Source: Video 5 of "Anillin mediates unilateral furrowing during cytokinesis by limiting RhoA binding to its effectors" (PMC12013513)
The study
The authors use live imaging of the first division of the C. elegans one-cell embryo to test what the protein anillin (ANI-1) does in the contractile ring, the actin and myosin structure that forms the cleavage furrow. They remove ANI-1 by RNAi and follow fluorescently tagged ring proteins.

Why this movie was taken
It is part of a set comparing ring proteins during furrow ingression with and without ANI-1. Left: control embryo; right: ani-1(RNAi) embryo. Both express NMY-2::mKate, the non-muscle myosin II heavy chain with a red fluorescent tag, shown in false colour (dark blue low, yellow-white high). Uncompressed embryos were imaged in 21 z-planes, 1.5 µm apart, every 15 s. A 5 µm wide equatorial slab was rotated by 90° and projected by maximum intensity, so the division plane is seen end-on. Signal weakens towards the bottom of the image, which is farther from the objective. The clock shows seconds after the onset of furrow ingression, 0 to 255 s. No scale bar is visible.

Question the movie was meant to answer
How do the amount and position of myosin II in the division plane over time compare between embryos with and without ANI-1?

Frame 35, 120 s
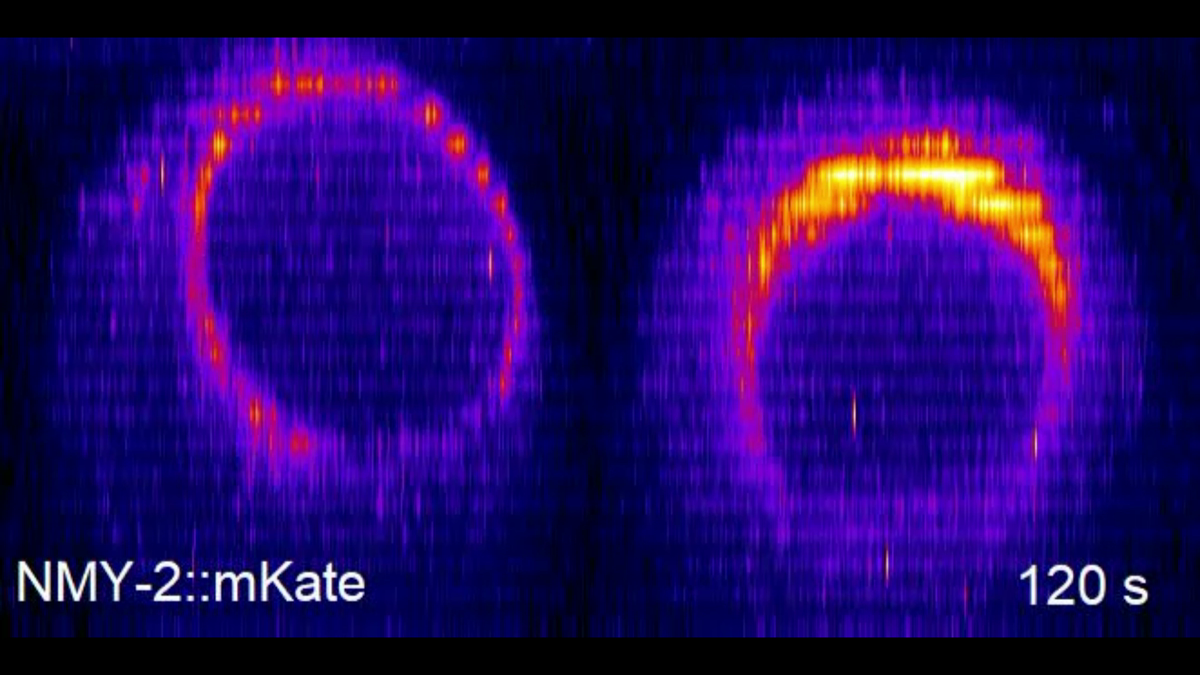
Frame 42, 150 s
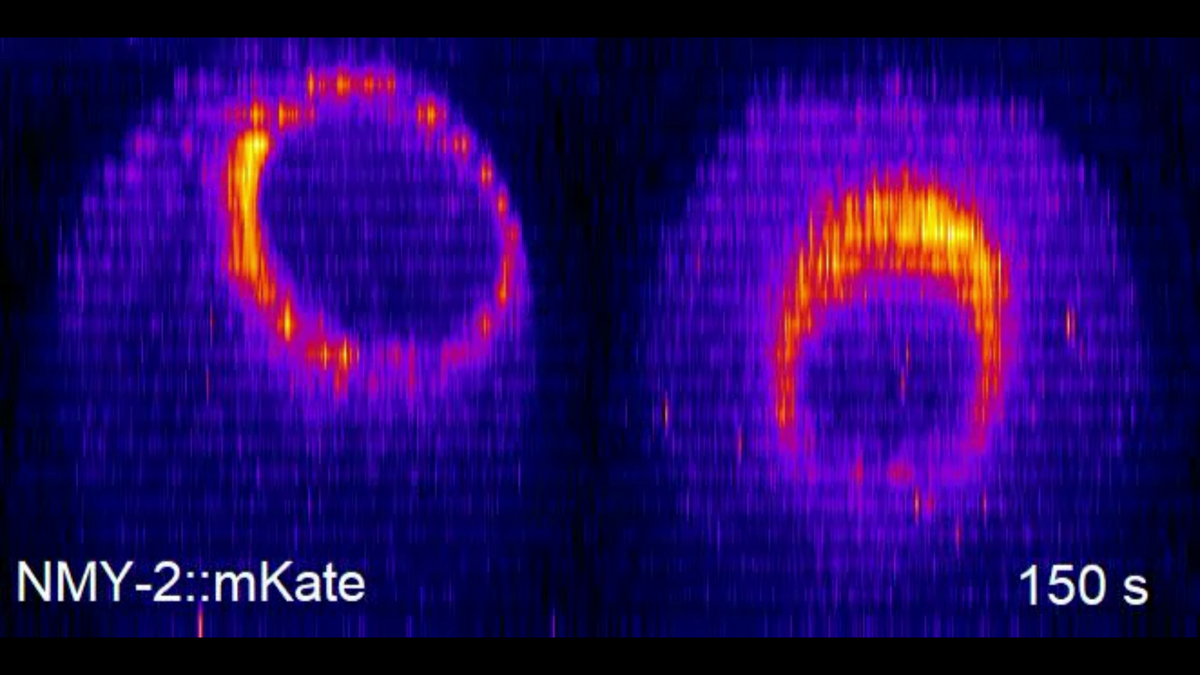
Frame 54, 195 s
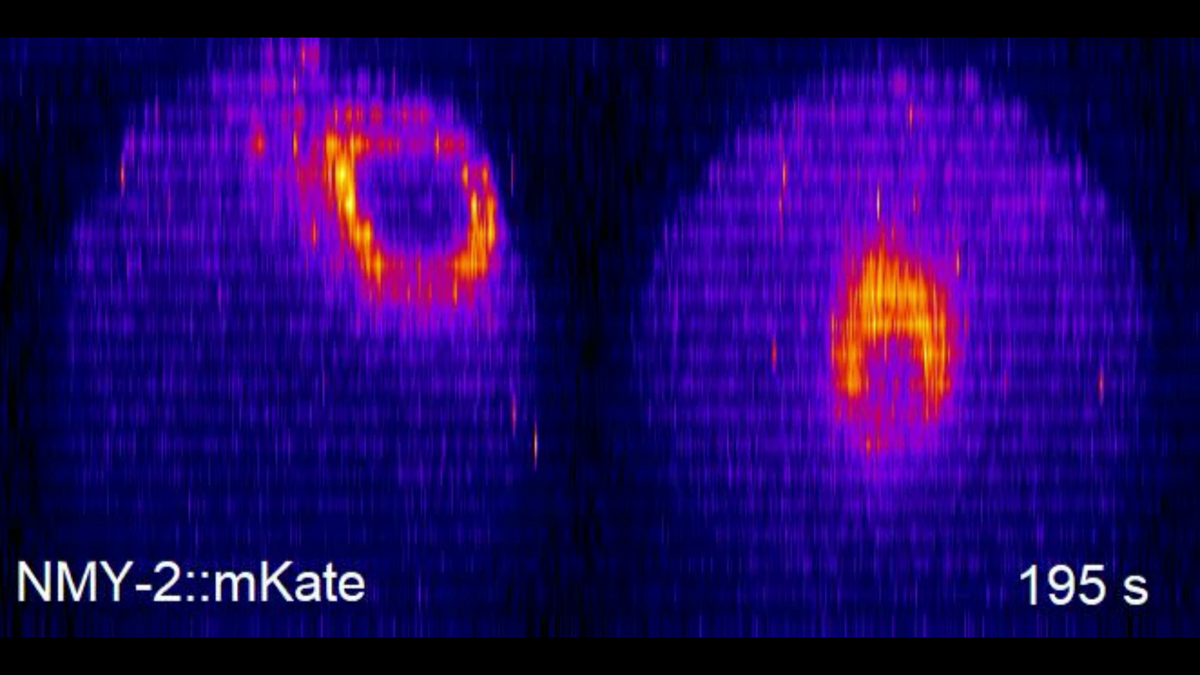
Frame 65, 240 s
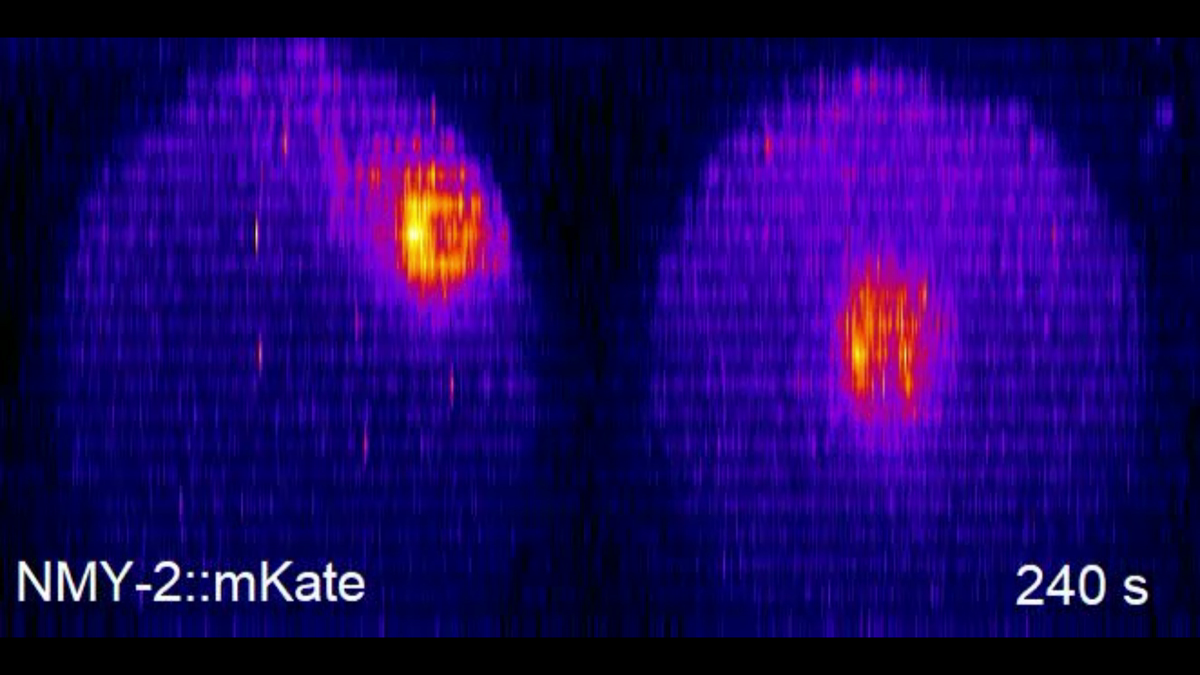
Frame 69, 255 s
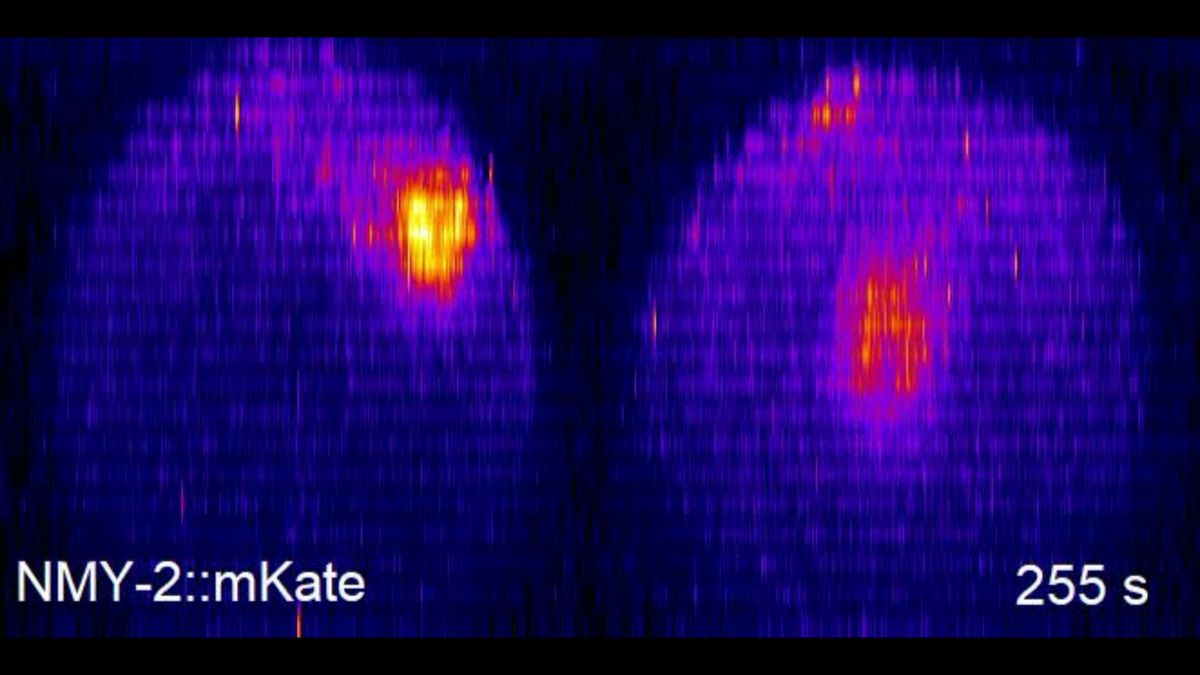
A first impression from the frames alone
A straight NMY-2 tail joins the off-centre control ring to the near-side cortex; no comparable tail forms without ANI-1. Seen: a spur appears where the leading flank meets the near side at about 165 s. By 180-210 s it is a streak that continues the line of the leading flank past the ring toward the near surface, and it dims by 255 s. The ani-1(RNAi) ring loses more signal but leaves only a diffuse halo. Established: anillin can bind actin, myosin and septins, and shedding of anillin- and septin-rich membrane from closing rings is known in other cells. Inference: the tail could be ring material kept as a bundle on newly ingressed membrane, or a tether that holds one sector to the cortex and keeps the ring off-centre. ANI-1 might be needed to keep shed myosin bundled. The notes mention shed signal but not its straight, ring-to-cortex geometry. A tilted furrow seen through the 5 µm slab could look similar.

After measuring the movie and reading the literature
Dividing worm ring may leave myosin behind
In two of three off-centre worm division rings that could be checked, a strip of myosin stayed near where one side of the ring had been 15 to 45 seconds earlier, which looks more like leftover material than a cable holding the ring.

The tests that would settle this finding cannot be run on these videos: a membrane marker in the same embryo, thin slabs aligned to the furrow, photoconversion and laser cutting. What follows is therefore a description with an inferred cause.

In the normal embryo the contractile ring closes off-centre, and its fast, leading side becomes rich in myosin. The first reader saw a straight tail from that side to the near surface and proposed a tether, or a bundle needing ANI-1.

A faint streak is there, outside the upper left of the control ring at about 180-240 s. It is clearly above background at only two time points, 210 and 225 s. It is not an extension of the leading flank. At 225 s it lies 67 pixels, roughly 4 micrometres, to one side, close to the flank position of 180 s. It is not fixed: it drifts slowly toward the ring. Its identity at 195 s is uncertain, because a second ridge lies farther left, and a peak at 255 s is unexplained.

A separate myosin strip behind the leading side was seen in 2 of 3 off-centre rings. In Video 8 with ANI-1 restored, the leading flank looks double at 225 s, and the outer strip stays near the earlier flank position while the inner one advances. Row profiles support this unevenly: at 225 s only one of three bands separates the strips. The off-centre Link+C-term ring shows no strip. The straight ring-to-cortex line was seen in 1 of 3.

I read the strip as material left behind, at about 60%. A folded or tilted furrow seen through the 5 micrometre projection is the main rival, at about 25%. A tether is unlikely, since the streak is offset and dims while the ring stays off-centre, but it was not tested mechanically.

A need for ANI-1 is not shown. The one ani-1(RNAi) myosin embryo has a centred ring, so position and ANI-1 loss cannot be separated. RHO-1 forms an oblique streak in the one ani-1(RNAi) embryo shown, although it is another protein.

Figure 5A prints the same control ring, with the streak unmarked. I also opened Figures 6, 7 and S5; Figure 8 stayed unopened when the call limit was reached. The review letter says shedding of ring components had not been noticed in this zygote. The nearest work opened describes anillin and septin shed from late fly rings (PMC7575755). What is left as new is a one-sided myosin strip in two embryos, its cause untested.

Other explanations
(a) Tilted, folded or two-layered furrow seen through the 5 um maximum projection: about 25%. For: streak elongated along the optical axis; diffuse near-side signal for formin, RHO-1 and mCherry::PH; slow drift with the ring. Against: a pure tilt should not leave a ridge in place while the flank moves on. Deciding test (thin aligned slab) cannot be run.
(b) ANI-1-dependent bundling of shed myosin: about 7%. For: 0 of 1 ani-1(RNAi) NMY-2 embryos has a streak. Against: that ring is centred, so position and ANI-1 loss are confounded; IT-RHO-1 forms a streak in 1 of 1 ani-1(RNAi) embryo, though it is another protein. Test needed: off-centre ani-1(RNAi) NMY-2 rings; none is available.
(c) Tether keeping the ring off-centre: about 5%. For: points toward the near cortex; drifts toward the ring. Against: offset from the flank, dims while the ring stays off-centre, no visible attachment in v8 WT, and Link+C-term is off-centre without it. Laser cutting needed; untested.
(d) Depth blur or scan skew: about 3%. Blur stays at the current flank x; the ridge is 67 px away at 225 s.

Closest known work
PMC7575755 (passages opened), the nearest: in Drosophila S2 cells anillin and Peanut are shed from the late ring/nascent midbody ring (from El Amine 2013); Lifeact-labelled F-actin is not. Same: material from a closing ring left outside it. Differs: anillin and septin and not myosin; later stage; not a one-sided strip.
PMC6063732 (passages opened): in this zygote, ring constriction is coupled to disassembly; cortical movement in the division plane could not be monitored. Differs: no left-behind streak in the passages read.
PMC10709429 (passages opened): off-centre closure in this zygote; passages read do not mention trailing myosin.
PMC3909275 (abstract only): anillin-septin tubules from the intercellular bridge, later stage.
PMC3824018: not in the open collection.
Left as new: a one-sided myosin strip behind the leading flank in 2 of 3 off-centre zygote rings.

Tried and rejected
'Continues the line of the leading flank': rejected, 67 px offset at 225 s. Tether: not favoured, but only laser cutting would test it. ANI-1 requirement: not supported, one embryo each with different ring positions. Depth blur and scan skew: rejected on position. Strictly stationary residue in Video 5: rejected, it drifts toward the ring. The annulus ratio is crude: some ani-1(RNAi) maxima fall on the ring's own lower side, and at 255 s its radius was mis-set (190 px). Row-peak detection does find the visible double strip in v8 WT, but at 225 s only in the lowest band. C-term and C+N-Link profiles contain extra peaks that I could not assign, so their negatives are weak.

